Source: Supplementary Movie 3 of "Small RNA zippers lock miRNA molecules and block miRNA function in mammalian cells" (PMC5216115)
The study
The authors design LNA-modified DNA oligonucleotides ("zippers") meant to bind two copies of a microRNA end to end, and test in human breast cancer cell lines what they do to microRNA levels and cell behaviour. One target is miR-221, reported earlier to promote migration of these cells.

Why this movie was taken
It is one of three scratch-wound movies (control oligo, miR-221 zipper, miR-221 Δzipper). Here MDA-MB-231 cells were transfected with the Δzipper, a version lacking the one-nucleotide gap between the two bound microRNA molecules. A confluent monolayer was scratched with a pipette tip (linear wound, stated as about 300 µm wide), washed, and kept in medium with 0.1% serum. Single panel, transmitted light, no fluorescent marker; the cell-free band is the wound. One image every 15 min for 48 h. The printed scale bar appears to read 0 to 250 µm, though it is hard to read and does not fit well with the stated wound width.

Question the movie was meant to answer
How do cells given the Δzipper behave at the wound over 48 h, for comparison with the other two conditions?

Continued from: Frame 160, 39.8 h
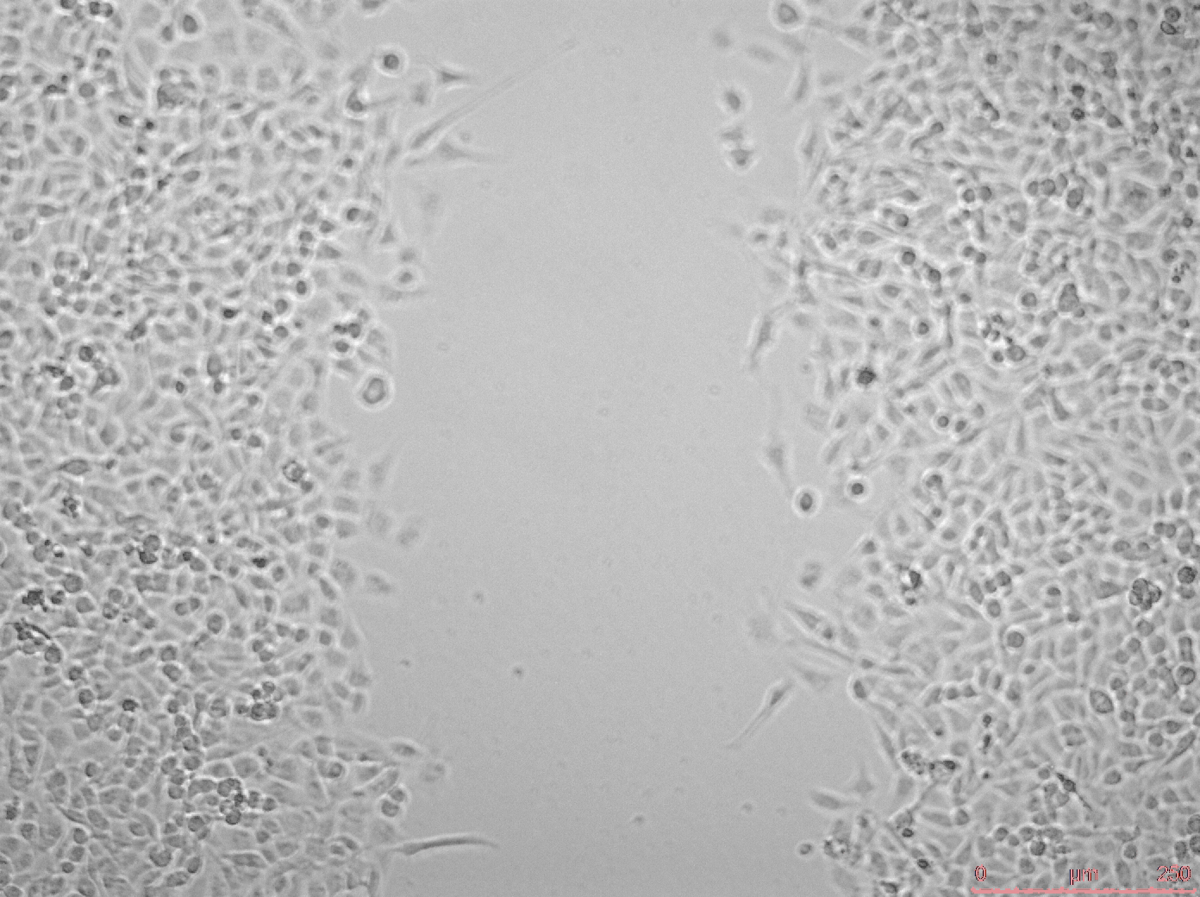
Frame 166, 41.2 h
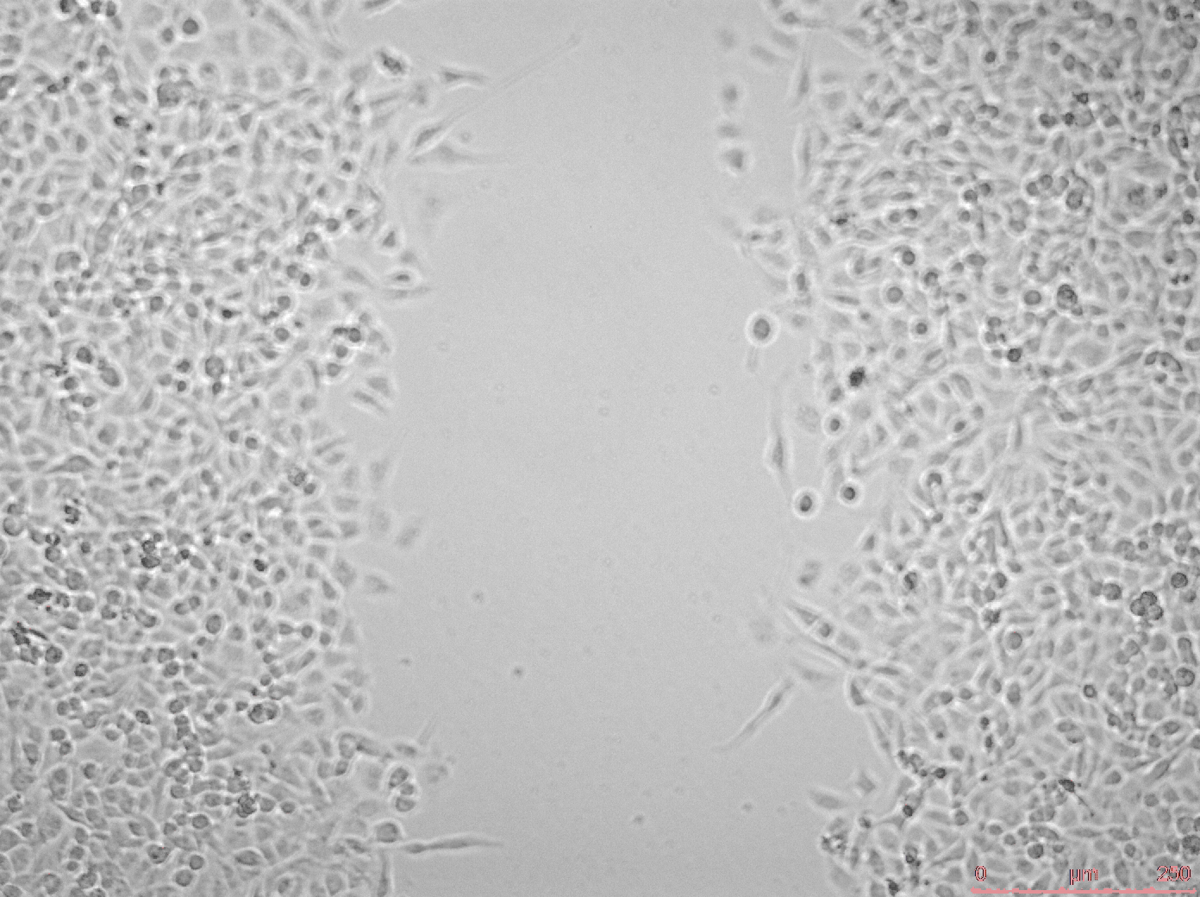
Mitosis again cycles cells out of migration and back, while the active margin creeps forward by less than 10 µm and the other hardly at all. On the slower margin, a large round border cell split by 40.0 h, and by 41.2 h its daughters are two flat, elongated cells at the edge. Adhesions were therefore rebuilt in about an hour, faster than I described for earlier daughters. Farther along, another round border cell became a lumpy pair and has since lengthened, probably also a division.

On the active margin, a spindle-shaped leader stayed stretched until about 40.8 h, then was nearly round by 41.0 h. It leaves a thin remnant of its tail, as expected when mitotic cortical tension overcomes weakened adhesions, although transient retraction is possible until daughters appear. Deeper in that sheet, the lobes of the bubbly cluster have gathered into smooth, rounded bodies instead of shrinking, which favours a blebby division over death.

The gap pair is losing its rounded outline, suggesting early re-spreading. The dark border cell remains ragged, and a small round body now sits near it again, which fits a drifting loose cell. The two isolated round cells remain unspread.

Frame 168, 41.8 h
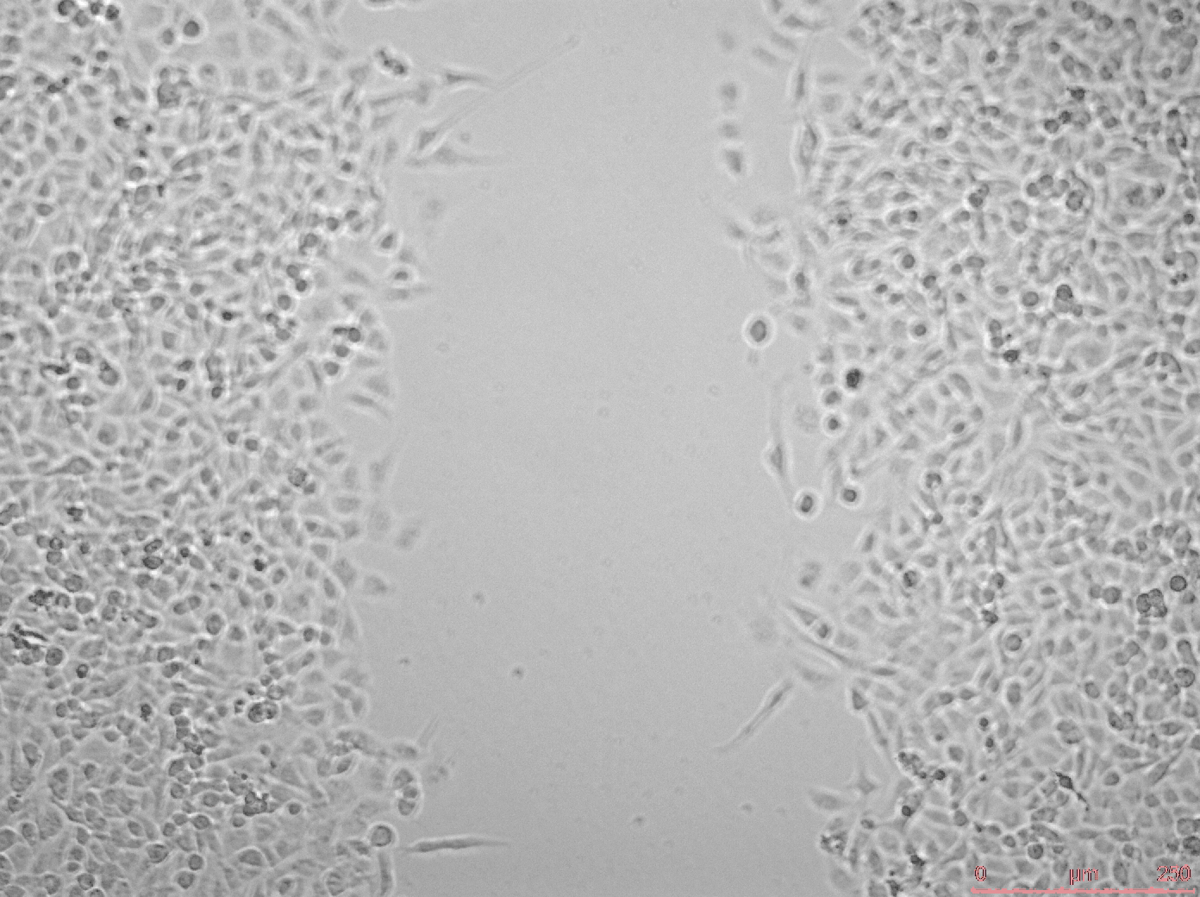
Mitosis keeps turning cells over on both sides, while neither sheet makes a clear net advance in this half hour. Inside the more active sheet, a round cell several rows behind the border was still single at 41.5 h and is two small, adjacent bodies by 41.8 h, so cytokinesis is the likely reading, again within one interval. On the slower margin, a border cell behind the spindle-shaped leader has drawn into a smooth sphere, probably entering mitosis. That leader remains stretched into the wound and has shifted forward only slightly.

The leader that rounded at 41.0 h is still single and its tail remnant is fading, which fits continued mitotic rounding but does not confirm it. The dark border cell has become more compact, its spikes less evident, again without re-spreading. The small body beside it now looks like a rounded cell; it was angular in the same place at 41.2 h, so it is probably a resident cell rounding up rather than the drifting one I suggested. The two isolated round cells remain unspread.

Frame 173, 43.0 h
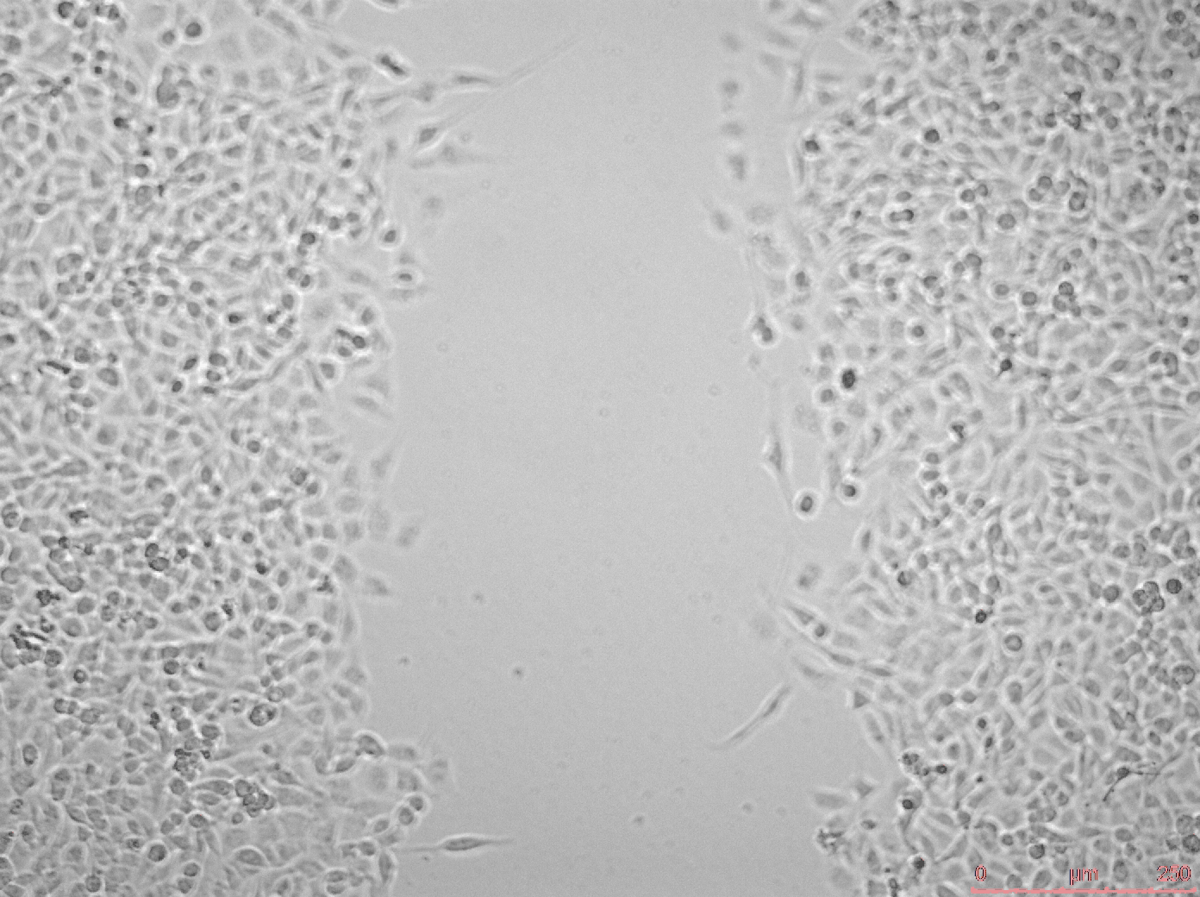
Mitosis still takes border cells out of migration and returns them, and neither sheet makes a clear net advance. The leader that rounded at 41.0 h on the active margin was in mitosis: by 42.0 h it had become a lumpy, blebbing pair. By 43.0 h the pair is joined to a long, thin process running along the wound edge, so at least one daughter is probably already re-adhering. Blebbing here therefore probably reflected high cortical tension during division rather than death.

Several rows behind that margin, a large round cell was still single at 42.8 h and is two smaller bodies by 43.0 h. On the slower margin, the newly rounded sphere lost its outline by 42.0 h and small cells now occupy its place, probably daughters. The spindle-shaped leader beside it has shifted its body slightly forward, trailing a thin tail.

Farther along the active margin, a spindle-shaped border cell contracted by 42.0 h and remains unpaired; mitosis or retraction is possible. The dark border cell and the two isolated round cells have not re-spread.

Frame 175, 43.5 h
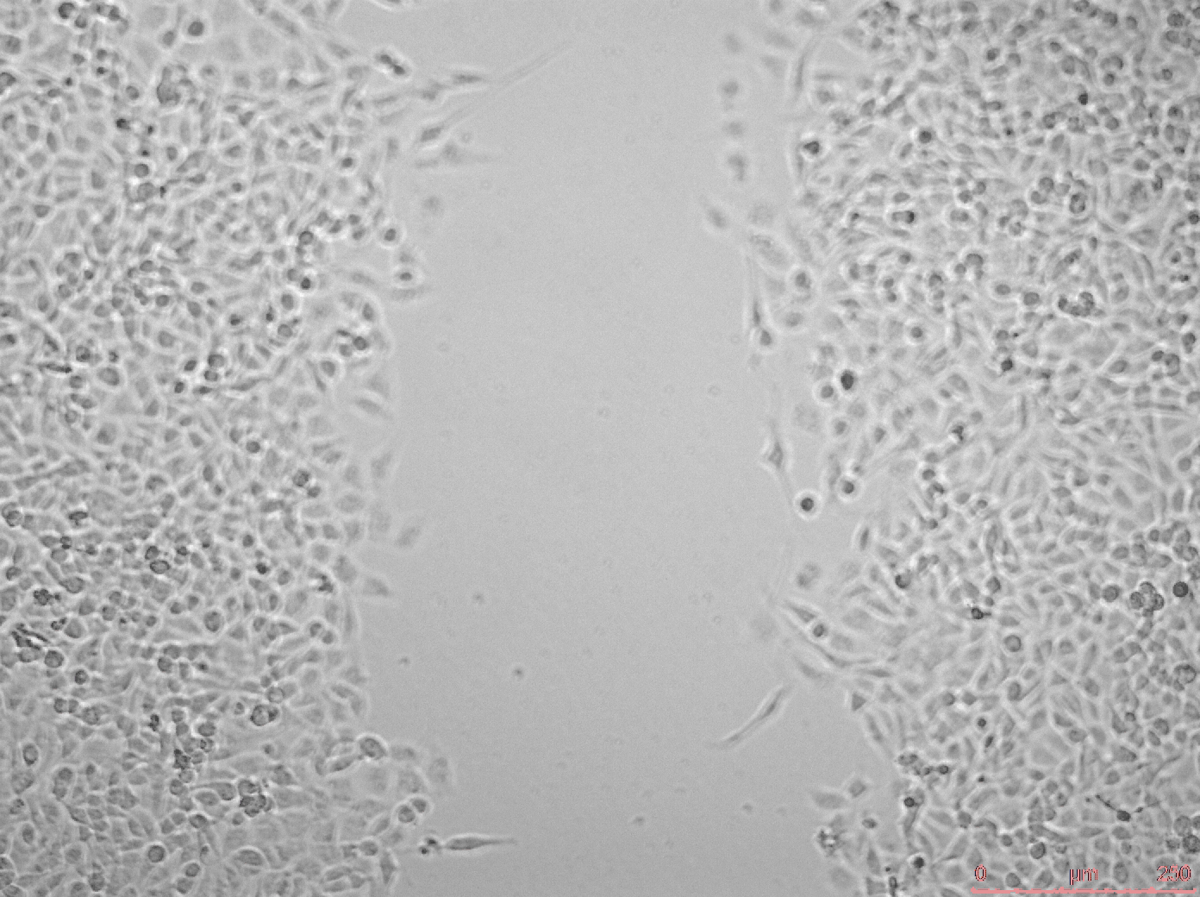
The re-spreading of recent daughters is the main change here, and neither sheet makes a clear net advance. The pair on the active margin, lumpy and blebbing at 43.0 h, has drawn out into a smoother, tapered shape along its process, supporting the reading that its blebs reflected division rather than death. Its long axis still follows the wound edge, so renewed adhesion is not yet producing movement into the space.

Deeper in that sheet, a large round cell was still single at 43.2 h and is a cluster of smaller lobes by 43.5 h, probably cytokinesis, although blebbing could look similar. A nearby cluster of round cells rearranged from a stack into a row, suggesting weak attachment.

On the slower margin, a small lumpy body appeared at the rear of the spindle-shaped leader by 43.2 h, where its thin tail had run. The tail may have retracted and bunched up, or loose debris may have lodged there; the leader's front barely moved. The dark border cell and the two isolated round cells remain unspread.

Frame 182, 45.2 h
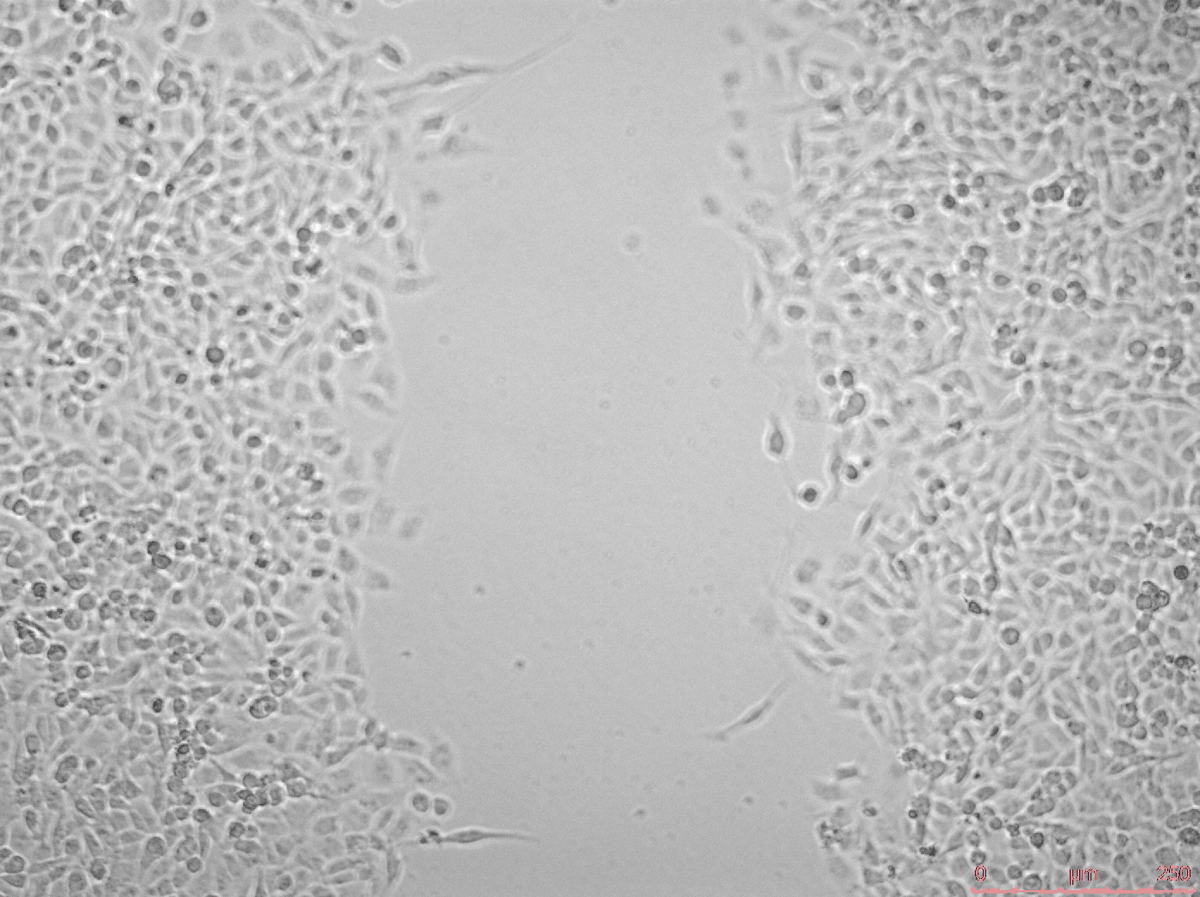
Border cells continue to enter and leave mitosis, and neither sheet makes a clear net advance. On the active margin, the daughters that were tapering at 43.5 h have thinned into pale, flat spindles, as expected when adhesions rebuild, but still lie along the wound edge. A neighbour beside them was round by 44.5 h and remains single, probably entering mitosis. Next to the dark border cell, a flat cell pulled itself up within one interval at 45.0 h into a large, pale, kidney-shaped body; it is not a smooth sphere, so partial retraction is as likely as mitosis. A spindle cell at the edge has plumped up and partly withdrawn its processes since 45.0 h; whether it will divide is unclear.

Farther along, a dark, round border cell slid along the margin from about 44.8 h and was gone from its place by 45.2 h, too abruptly for ordinary spreading or crawling, so it probably detached.

On the slower margin, the spindle-shaped leader's tip crept forward, and another cell lengthened until its tip met the thin process a neighbour has long held in the wound, without followers. The lumpy pair near it, which I read as a division at 41.2 h, has drawn back into one oval body instead of flattening, so that division probably failed or was only blebbing. Protrusion thus persists even late, but remains individual.

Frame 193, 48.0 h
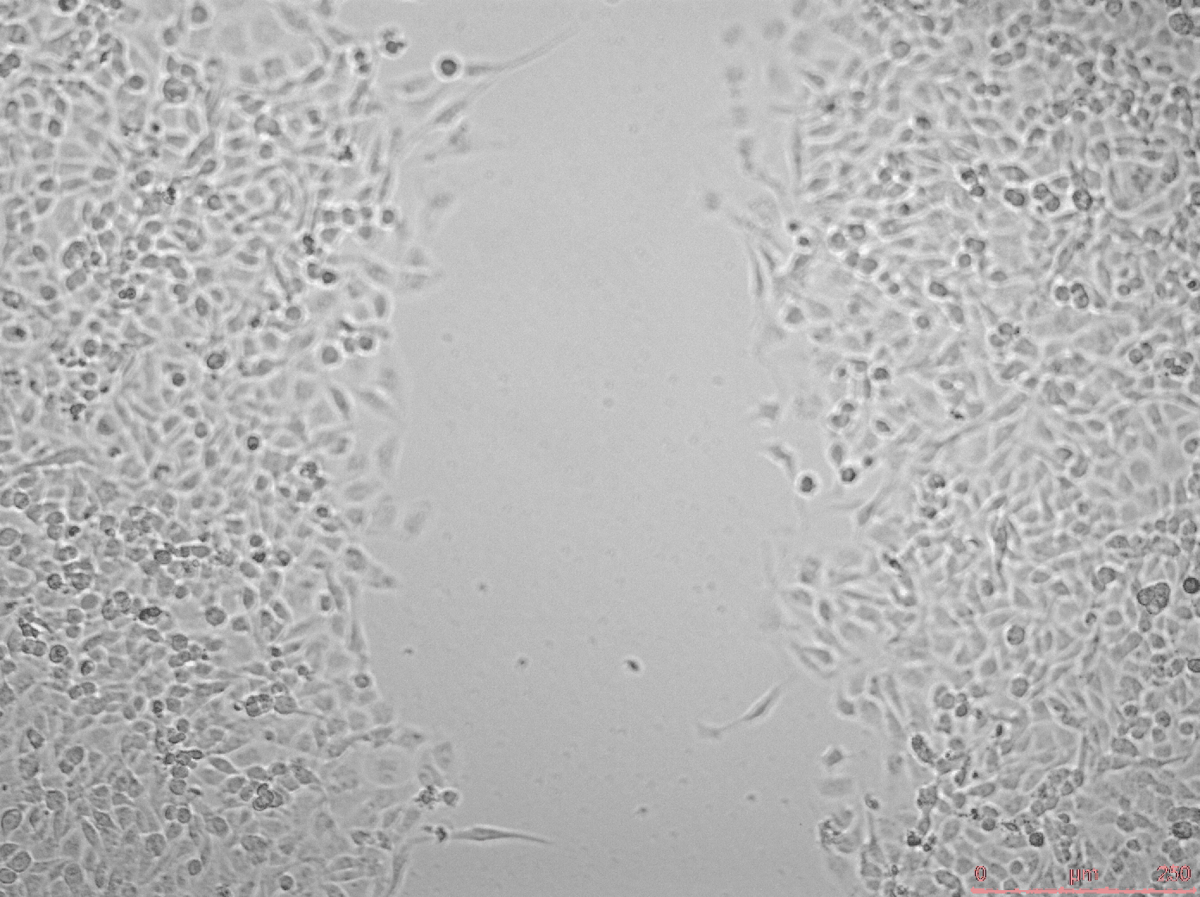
Mitosis keeps taking leaders out of migration up to the end, and the wound is still open at 48 h: by the printed bar about 390 to 410 µm of gap remains, roughly 35 to 38% narrower than at the start. On the active margin, the plumping spindle cell was dividing: it was compact by 45.8 h, a joined pair by 46.0 h, and by 47.2 to 48.0 h its daughters were separating and becoming angular at the edge. Rebuilding of adhesion can therefore begin within about an hour. The kidney-shaped body nearby turned angular, broke into blebs at 46.0 h and resolved into separate compact and elongated bodies, so a blebby division is probable, though death of part of it is possible.

On the slower margin, the leader whose tip met its neighbour's long process rounded by 47.0 h and remains single, while the process in front of it persists, probably as an anchored fibre; mitotic entry is likely. The compact neighbour that failed to flatten after 41 h has become lobed again, through division or blebbing. The spindle-shaped leader crept forward alone.

Round bodies in the gap shifted too fast to be crawling, so they are probably detached cells. The Δzipper cells thus remain motile and cycling, but individual protrusion has not become closure; whether the Δzipper contributes requires the control movie.

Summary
Freed border cells polarise, protrude and pull on the substrate, while weak cohesion lets leaders move without followers and mitosis repeatedly interrupts them. By 5 h, both margins had gained about 20 µm on average, one of them in ragged tongues with several rows behind, the other more as single cells. Advance then slowed to about half that pace. By 16 to 24 h some tongues had loosened into separate cells, and protrusions often ran along the wound. Front cells rounded, divided and re-spread throughout (pairs at 17.8, 29.0, 39.2 and 46.0 h), usually regaining flat shapes within one to several hours. Some cells fragmented, probably dying, but several blebbing cells had first split in two and proved to be dividing. The sheets became more crowded with small and rounded cells.

Closure never stopped for long. The gap shrank at about 9 µm per hour in the first 5 h and about 4 µm per hour afterwards, so it looks still over single intervals yet narrowed by 35 to 38% in all, from about 620 to 390-410 µm on the printed bar. The more active margin moved about 130 µm and the other about 90 µm. Migration, and probably crowding from division, contributed.

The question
Δzipper cells stay motile and cycling, but close the wound only partly in 48 h. The 0.0 and 48.0 h frames show this best: the margins are closer, yet a wide, nearly empty gap remains. This movie alone cannot give the comparison. Measured the same way in the companion movies, the control wound narrowed by about 41 to 47% and the miR-221 zipper wound by about 27 to 29%, which puts the Δzipper between them. That order fits a stronger effect of the zipper than of the Δzipper, but it rests on one wound per condition, and no movie shows miR-221 levels, so 0.1% serum, transfection stress and wound-to-wound variation remain possible. Percentages are safer than micrometres, because the bar gives a starting gap about twice the stated width.

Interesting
1. Two cells left behind when a tongue tip came apart drew in and stayed isolated, round and unspread, one from about 24 h and the other from about 28 h, to 48 h, while neighbours divided and flattened. Mitotic arrest, lost adhesion or slow death are possible. The persistence is fairly certain, the cause unknown. Phospho-histone H3, active caspase-3 and paxillin staining would separate these.

2. On the slower margin, one border cell put out a thin process at about 23 h that grew to some 200 µm, reaching partway into the gap, and lasted to the end. From about 42 h a neighbouring leader's tip met it, and that neighbour then lay along it and rounded at 47.0 h. The fibre might guide other cells. Contact is clear; guidance is a guess. Membrane and integrin imaging, with laser cutting of the fibre, would test it.

3. Spindle cells at the active edge often lie or move along the wound (17.2 to 45.2 h). Poor directional persistence or scratch-made substrate grooves could cause this. I am moderately sure of the alignment. Single-cell tracking with labelled nuclei, comparing scratches with barrier-made gaps, would distinguish the causes.

